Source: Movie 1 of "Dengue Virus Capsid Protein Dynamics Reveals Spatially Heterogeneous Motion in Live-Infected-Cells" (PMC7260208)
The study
The authors built a full-length dengue virus genome that encodes the viral capsid (C) protein fused to the red fluorescent protein mCherry. They put this viral RNA into cells and used confocal imaging and fluorescence fluctuation methods to study the distribution and mobility of C during one infectious cycle.

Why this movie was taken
It is part of the basic description of where C is over time, before mobility is measured. Mammalian cells (BHK-21 baby hamster kidney cells, according to the methods) were transfected with DENV C-mCherry RNA and imaged live on a laser scanning confocal microscope at 37 °C. The single greyscale panel is presumably the mCherry channel, where brighter means more C-mCherry. The text gives a window of 0 to 6 h after transfection, the period of viral protein translation and RNA amplification. There are 30 frames. No clock, scale bar or labels are visible in the two frames checked, and the frame interval and scale for this movie are not stated; it is not certain that the file spans the whole window.

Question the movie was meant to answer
When does C-mCherry signal become detectable after viral RNA transfection, where in the cell is it, and does its amount or distribution change with time?

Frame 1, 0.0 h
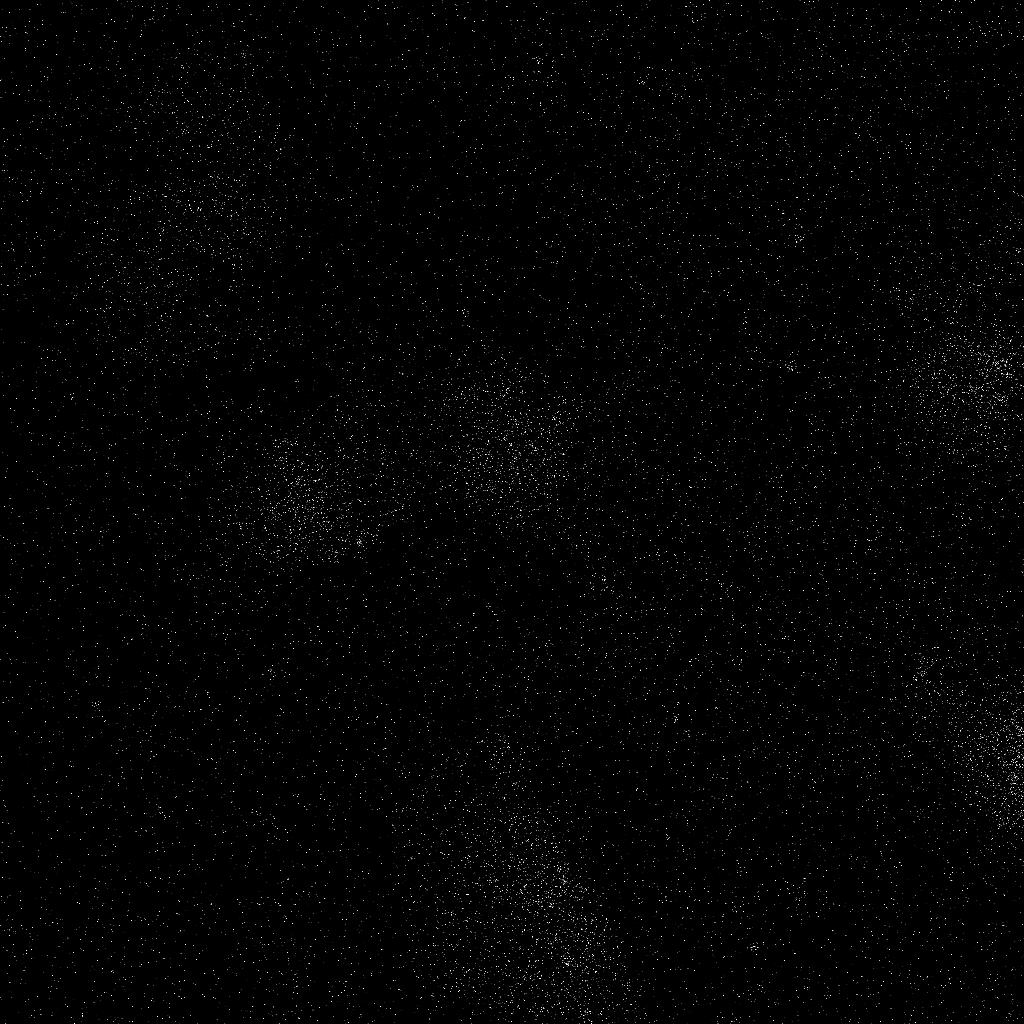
These BHK-21 cells have been given dengue RNA directly, bypassing virus entry, so the genome can serve at once as messenger RNA. From other work on dengue, ribosomes at the endoplasmic reticulum translate it into one polyprotein with capsid (C) at its start; proteases free C on the cytosolic side, where it can bind RNA and lipid droplets or enter nuclei and nucleoli. The non-structural proteins build replication complexes on ER membranes, and the new genomes they copy feed further translation. Because mCherry is encoded in the genome, its signal reports C that has been made and whose fluorophore has matured, a delay of tens of minutes. The movie asks when that pool appears, where, and whether it grows or shifts.

At this first time point the cells show little or no established C-mCherry. Around half a dozen cell-sized areas give slightly denser scattered counts than their surroundings, with no clear nuclear outline, nucleoli, reticular ER or droplet-like rings. This faint haze is probably autofluorescence, though a little early C-mCherry cannot be excluded without an untransfected control. A few tiny clusters might be vesicles or transfection complexes, but are barely above noise. This provides the baseline for judging any later rise.

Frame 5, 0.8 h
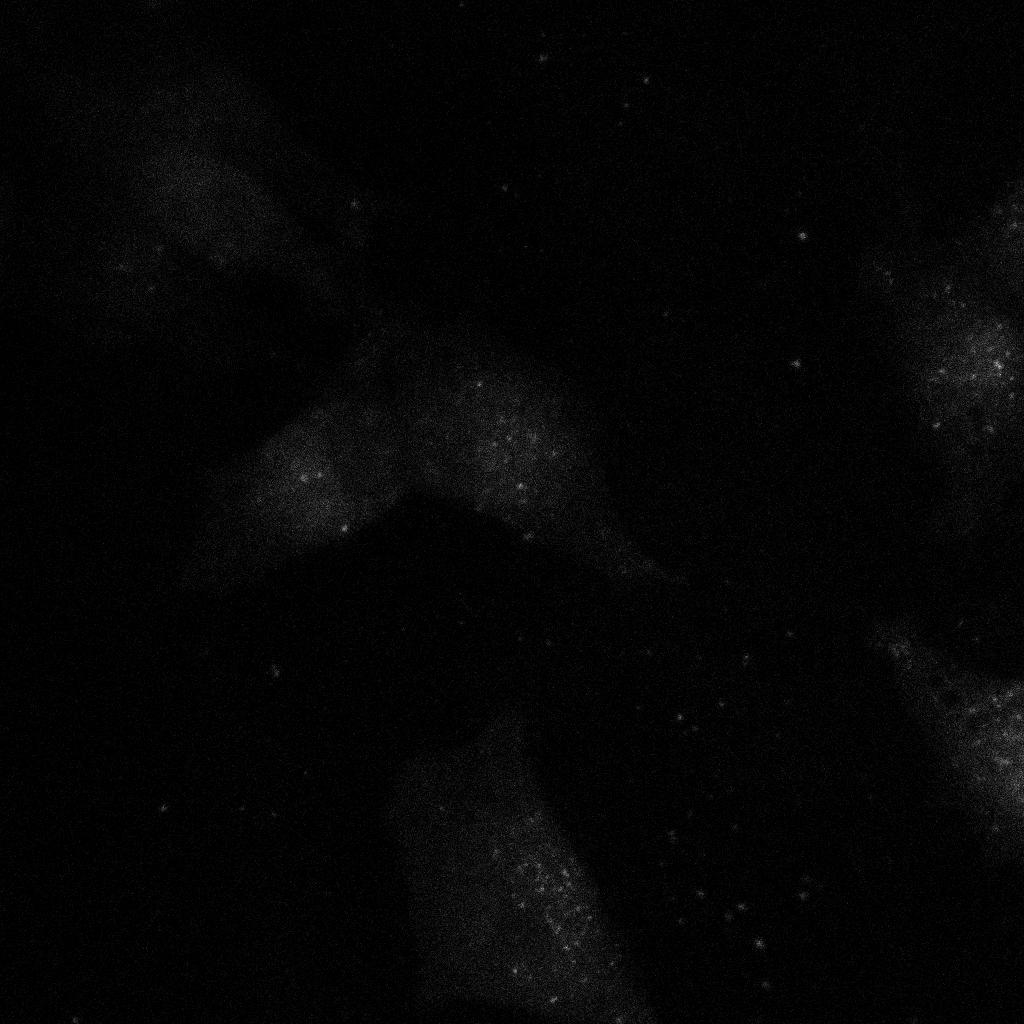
The cells may already be starting to make C-mCherry. Over the first three time points, while image noise stays the same, their haze rises by roughly a fifth to a half as the empty dish does not brighten. Translation of the delivered RNA could do this, although mCherry needs tens of minutes to mature, and autofluorescence or a small focus change could add to it.

The much larger sharpening that follows is not an onset of expression. It comes in steps between 0.4 and 0.8 h, mostly after 0.6 h, as pixel noise falls inside and outside the cells; that points to more signal averaging, which reveals diffuse cell bodies and fine puncta to one side of or around the presumed nuclei.

Several puncta outside the cells match faint clusters at the first time point, so they are probably transfection complexes or debris stuck to the dish, not new capsid. Inside cells, the puncta could be endosomes or lysosomes holding lipid–RNA complexes or autofluorescent material, or early C on droplets or ER. Small signal-free gaps already lie in the lower edge cell, probably vacuoles or droplets; none has a bright rim, and no cell shows a clear nucleolar pattern.

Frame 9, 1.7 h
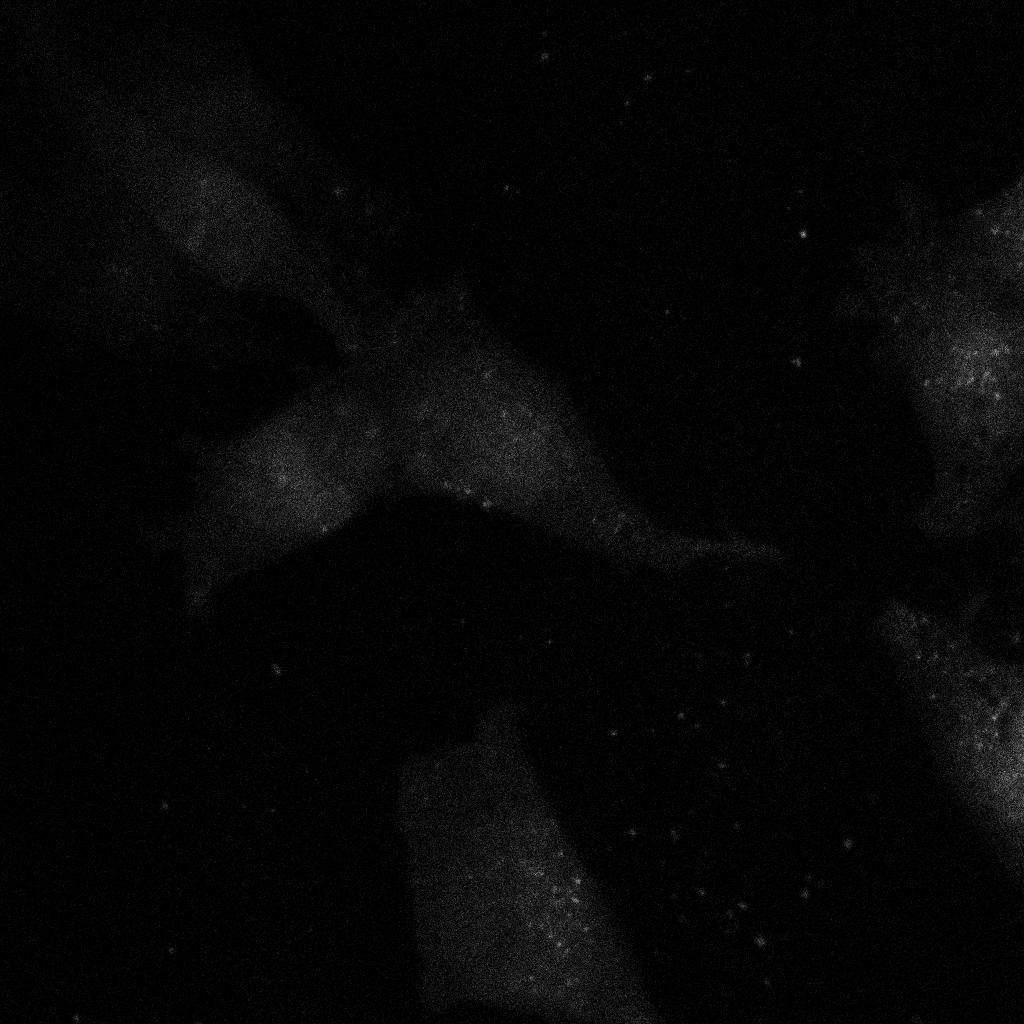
The cells are building up a diffuse pool that is probably C-mCherry: between 0.8 and 1.7 h their haze rises gradually by about 15–35%, in the central pair, the spindle-shaped neighbour that reaches toward them, the lower cell and the edge cells alike. Particles stuck to the dish hold their place and brightness, and the empty background does not rise, so higher detector gain is ruled out as the main cause. Newly translated C, freed into the cytosol and slowly maturing, would give this pattern; thickening cells or autofluorescence could contribute.

The puncta do not build up. They change position between time points and lose contrast as the haze rises around them, as expected of moving endosomes or lysosomes, though C on small organelles remains possible. Several soft rounded patches, broader than the puncta, become recognisable in each cell of the pair by 1.2–1.7 h, beside their shared border; they could be nucleoli. No droplet rings stand out.

The cells remain active: between 0.8 and 1.2 h, one of the pair extends a thin process, probably exploring the substrate, and keeps it to 1.7 h.

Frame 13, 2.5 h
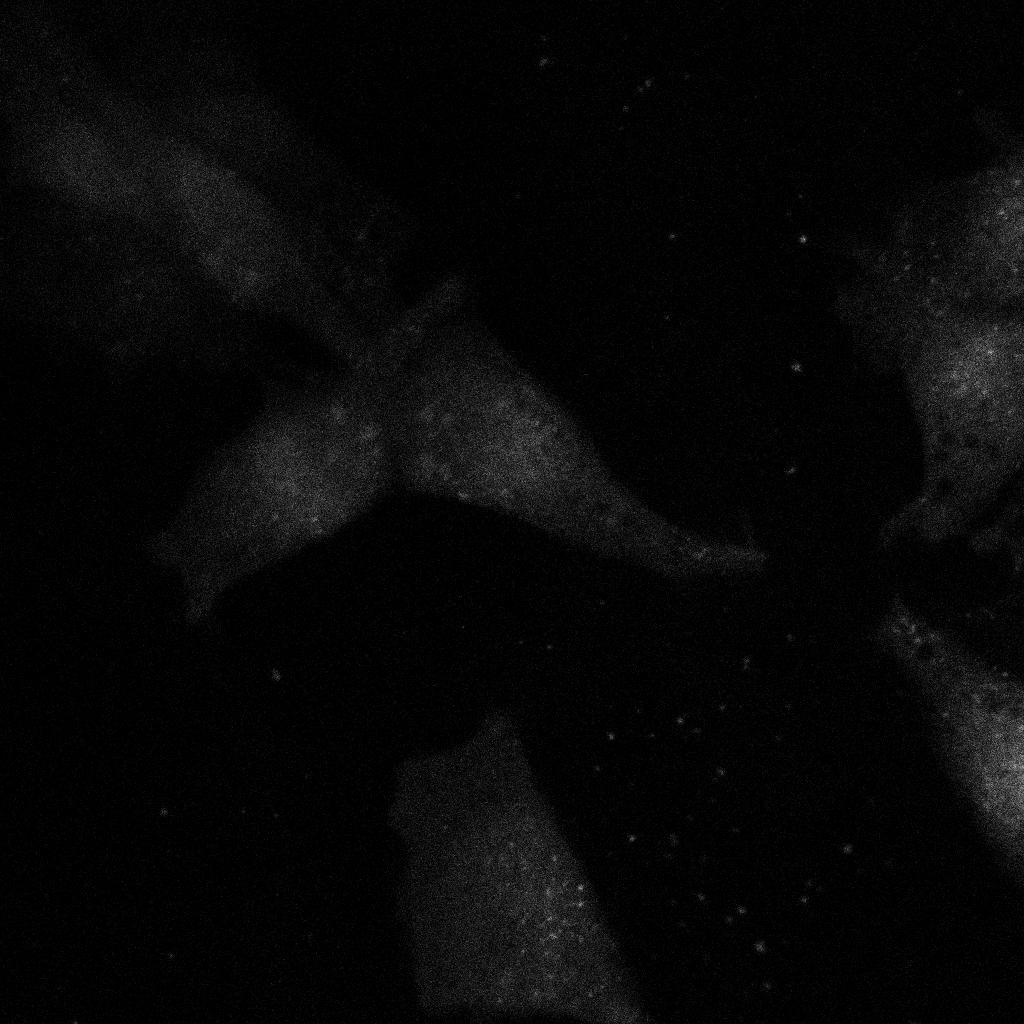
The diffuse pool that is probably C-mCherry keeps growing, by a further 15–30% from 1.7 to 2.5 h, while the dish particles barely change. The central pair also shows soft rounded patches more clearly from 1.9 h. They keep the arrangement already recognisable by 1.7 h, unlike roving endosomes, and brighten about as much as their surroundings. They could be nucleoli: in fixed, dengue-infected BHK cells, C accumulates there (PMC2760139), where it might be held by binding RNA. With no clear nuclear outline, perinuclear organelles also remain possible.

The diffuse signal fills the cytoplasm around dark round gaps, seen in the edge cells since 1.4 h or earlier and now larger and clearer. These are probably vacuoles or lipid droplets; if droplets, they show no visible C coat yet. Puncta in the edge cells lose contrast as the haze rises around them, again arguing that they are not the main accumulating pool.

The pair's long process keeps its reach while its end broadens, and a finger-like projection becomes distinct near the spindle-shaped neighbour.

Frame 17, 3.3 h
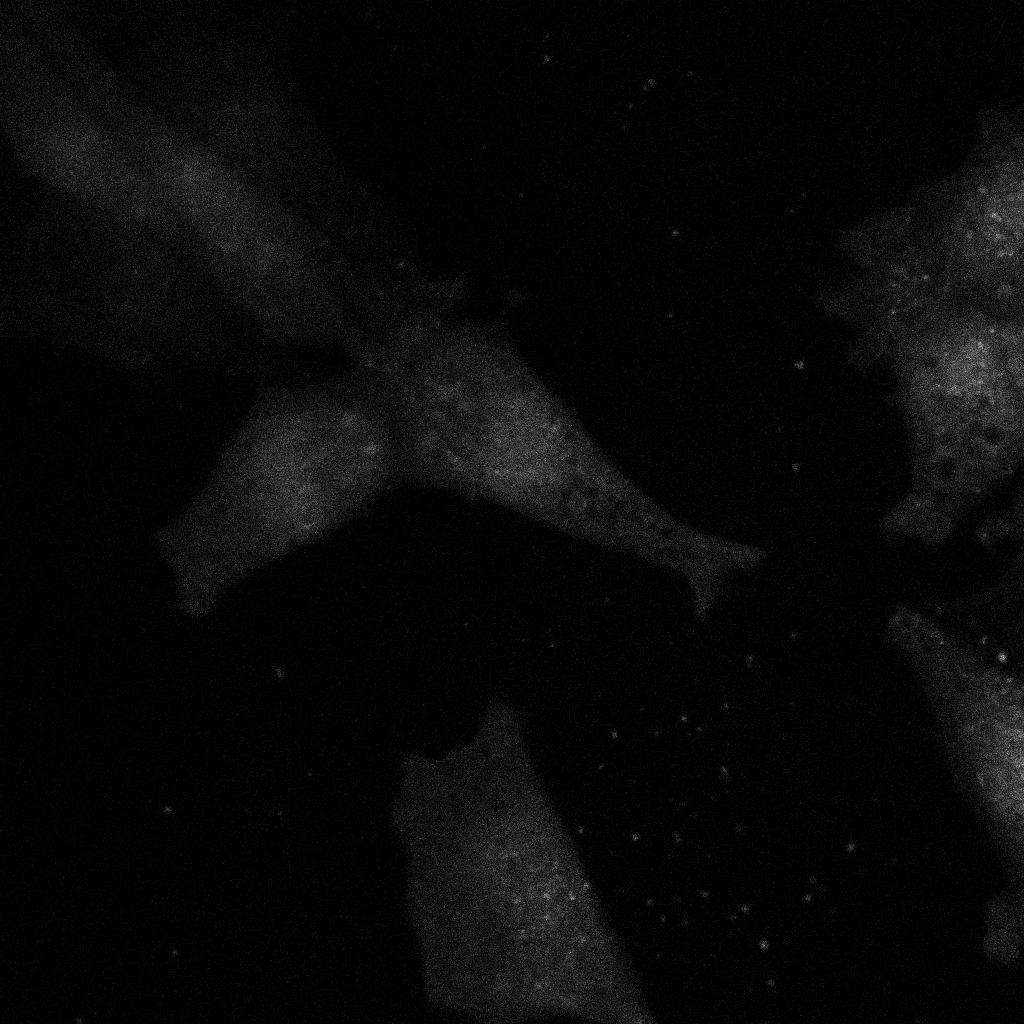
The cells go on adding to the diffuse pool that is probably C-mCherry, though more slowly: the haze rises about 7–20% from 2.5 to 3.3 h, most in the edge cells and least in the left cell of the pair. Dish particles brighten by about 10%, so in the left cell the change could be optical. At the same time the cells remodel their cytoplasm and edges. Round signal-free compartments multiply in the long process of the central pair from about 2.9 h, and those in the edge cell become larger and sharper. They exclude the diffuse signal and lack a bright rim, so they show no detectable C coat. Their growth and size favour fluid-filled vacuoles, perhaps endocytic ones provoked by transfection, over lipid droplets, though a focus change could expose more of them.

The soft patches keep pace with their surroundings in the left cell of the pair, while those in its partner become less distinct. Selective nucleolar capture of C is therefore not shown, and perinuclear organelles remain possible.

The long process forks: a side branch appears faintly at 3.1 h and fills with cytoplasm by 3.3 h, probably as actin pushes out a new protrusion. The finger near the spindle-shaped neighbour shortens into a ragged edge, while the upper edge cell reshapes its thin margin.

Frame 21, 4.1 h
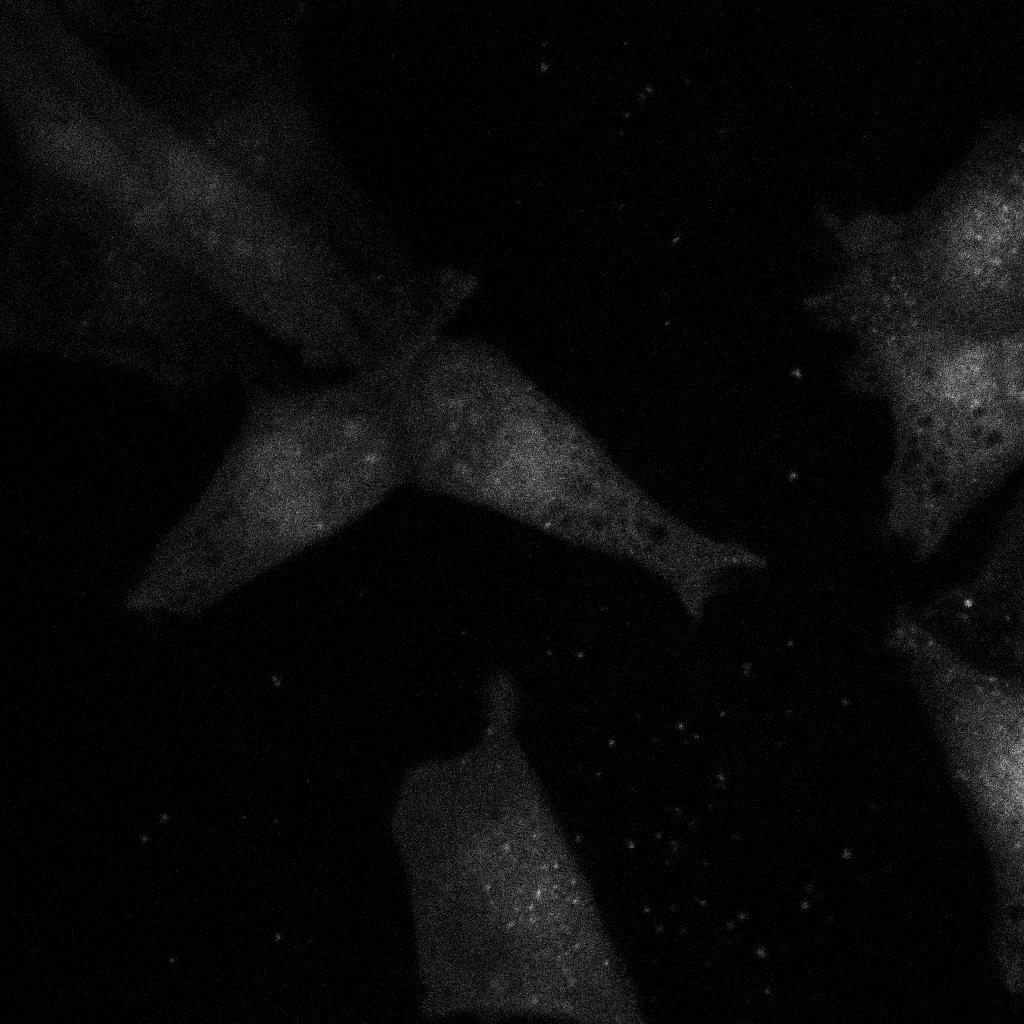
The cells clearly add to the diffuse pool that is probably C-mCherry: from 3.3 to 4.1 h the haze rises by about a fifth to a quarter in the central pair, lower and edge cells, and by about a tenth in the spindle-shaped neighbour, while dish particles change by only a few per cent. Growth is strongest in the bright cytoplasm beside the presumed nuclei, where ER-bound translation would release C, although a thicker cell body would also look brighter.

The soft patches stand out again in the right cell of the pair, inside a roughly rounded area beside the brighter cytoplasm, and they persist in the left cell. Two or three similar ones become visible in the spindle-shaped neighbour from 3.7 h. The fixed arrangement and recurrence favour nucleoli in faintly outlined nuclei. The patches brighten, but largely in step with the signal around them, so selective C capture is unproven.

The signal-free compartments persist, with a large one in the forked process by 4.1 h that could come from vacuole fusion or swelling. None gains a rim of C.

The left cell draws its blunt end into a taper. The lower cell sends out a thin spike at 3.7 h, which becomes a thicker process by 3.9 h, probably as cytoplasm follows an actin-driven protrusion.

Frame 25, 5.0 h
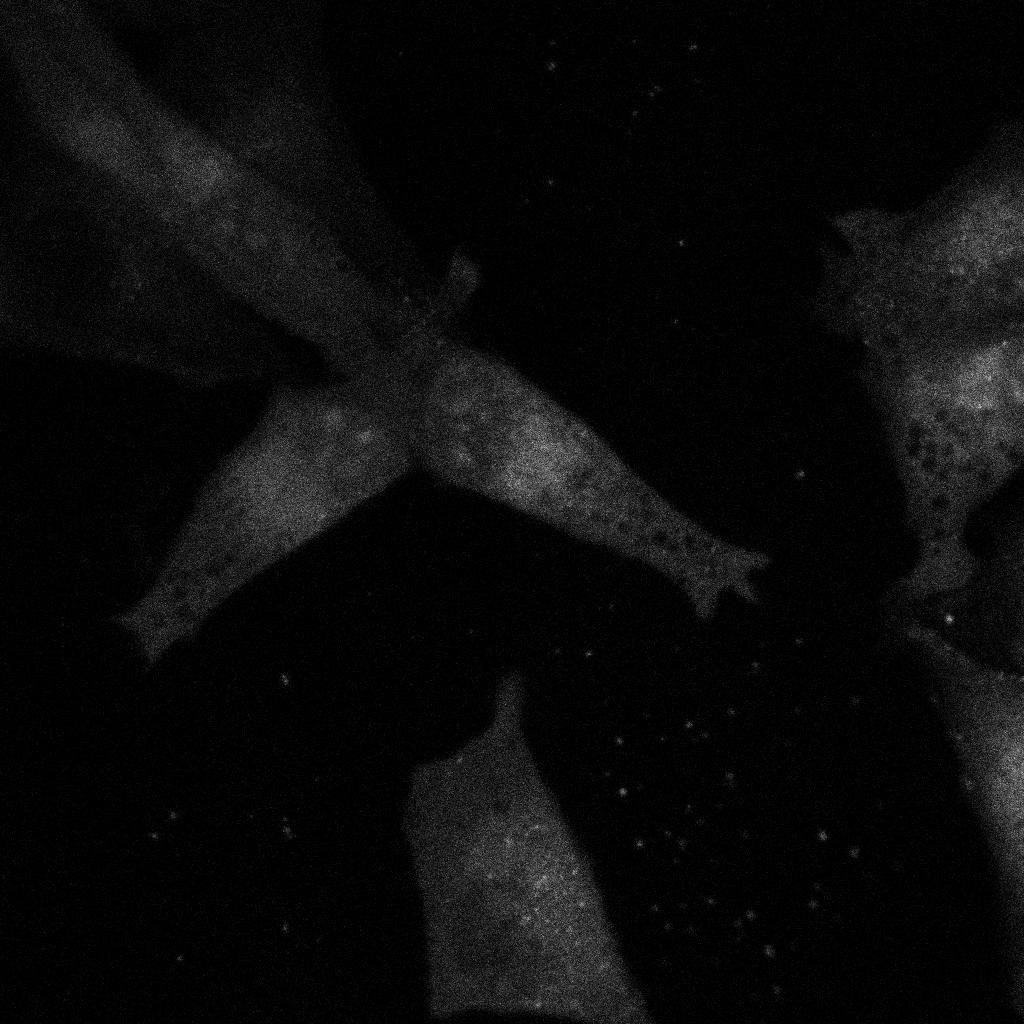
The cells keep exploring the substrate while the pool that is probably C-mCherry grows more slowly: from 4.1 to 5.0 h the haze rises about 15–20% in the right cell of the pair, about 10% in the spindle-shaped cell, and 4–8% in the others. A brief dip at 4.8 h affects cells and dish particles together, so it is not a loss of protein.

The compartment-rich edge cell makes the clearest advance: its lower end pushes into the gap from 4.6 h and by 5.0 h reaches the margin of the cell below, apparently touching it. The left cell of the pair splits its taper into prongs by 4.6 h and ragged fingers by 4.8 h, then narrows to a two-pronged tip, and the forked process gains a third finger by 5.0 h. Actin-driven protrusions that are tested and partly withdrawn would explain this.

The soft patches persist in both cells of the pair and in the spindle-shaped neighbour, and the two sets in the pair draw apart. One in the right cell begins to brighten faster than its surroundings; the rest follow the haze. That hints at nucleolar C accumulation without proving it.

The large compartment in the forked process is lost from view by 4.6 h, while smaller ones occupy the tip by 5.0 h; lasting fusion or swelling now looks less likely than movement through the optical section.

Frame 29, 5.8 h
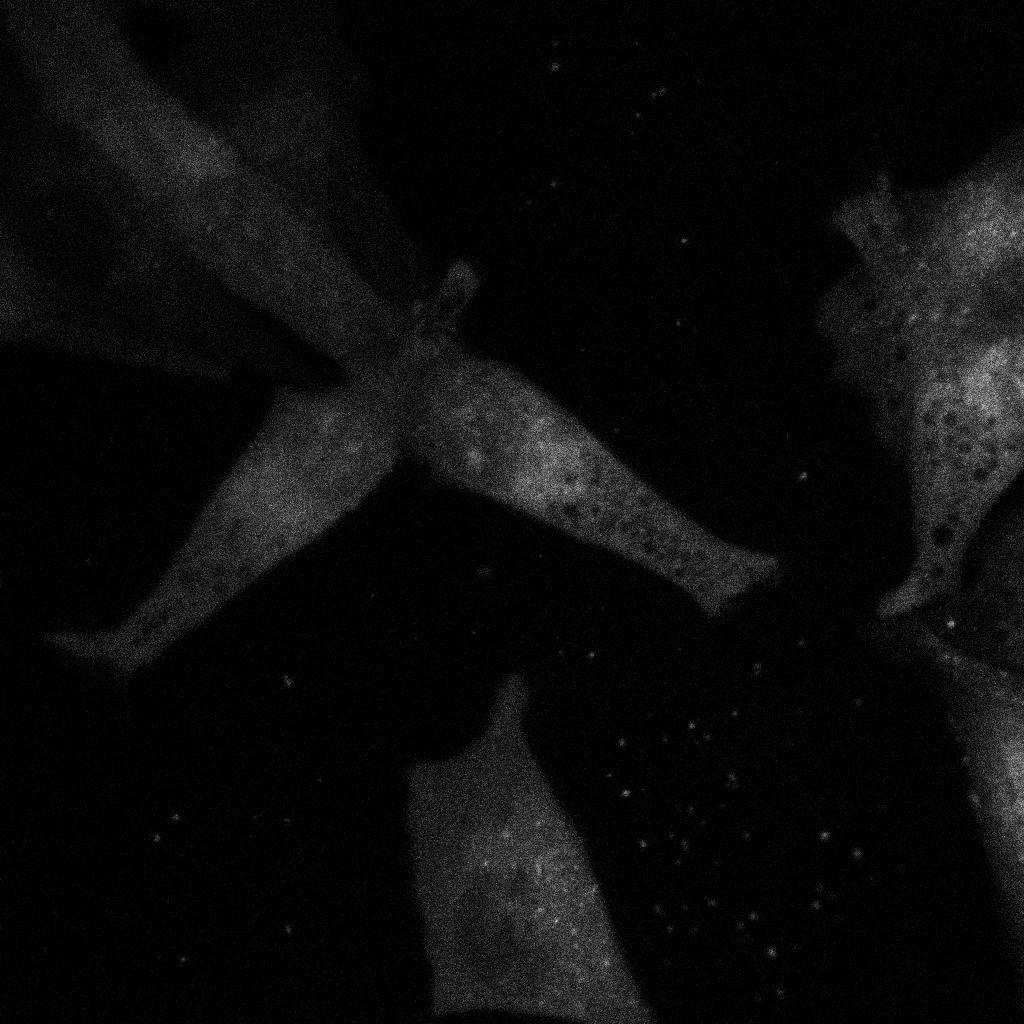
The pool that is probably C-mCherry levels off in most cells but keeps growing in the compartment-rich edge cell, which gains nearly a fifth from 5.0 to 5.8 h. The central pair and lower cell gain under a tenth, little more than the dish particles, and the spindle-shaped cell holds. The soft patches persist in both cells of the pair; one in the right cell continues to brighten more than its surroundings, to about twice their level, while the others do not. This fits C building up in one nucleolus, though a small focus change could favour one patch. The lower cell has a dim oval area, probably its nucleus, without comparable patches; if so, nucleolar C is not general, and most of its haze is cytoplasmic.

The left cell sends out a sideways process, faint at 5.6 h and filled with cytoplasm by 5.8 h. The forked process fills in between its fingers by 5.2 h, then keeps a broad, two-cornered end, as when a lamella spreads between protrusions. The edge cell tapers its lower end into a foot at its neighbour's margin, and a thin sheet spreads along its side.

Unrimmed compartments now also crowd the right pair cell beside its bright perinuclear cytoplasm. Their changing positions suggest mobile vacuoles, though focus may contribute.

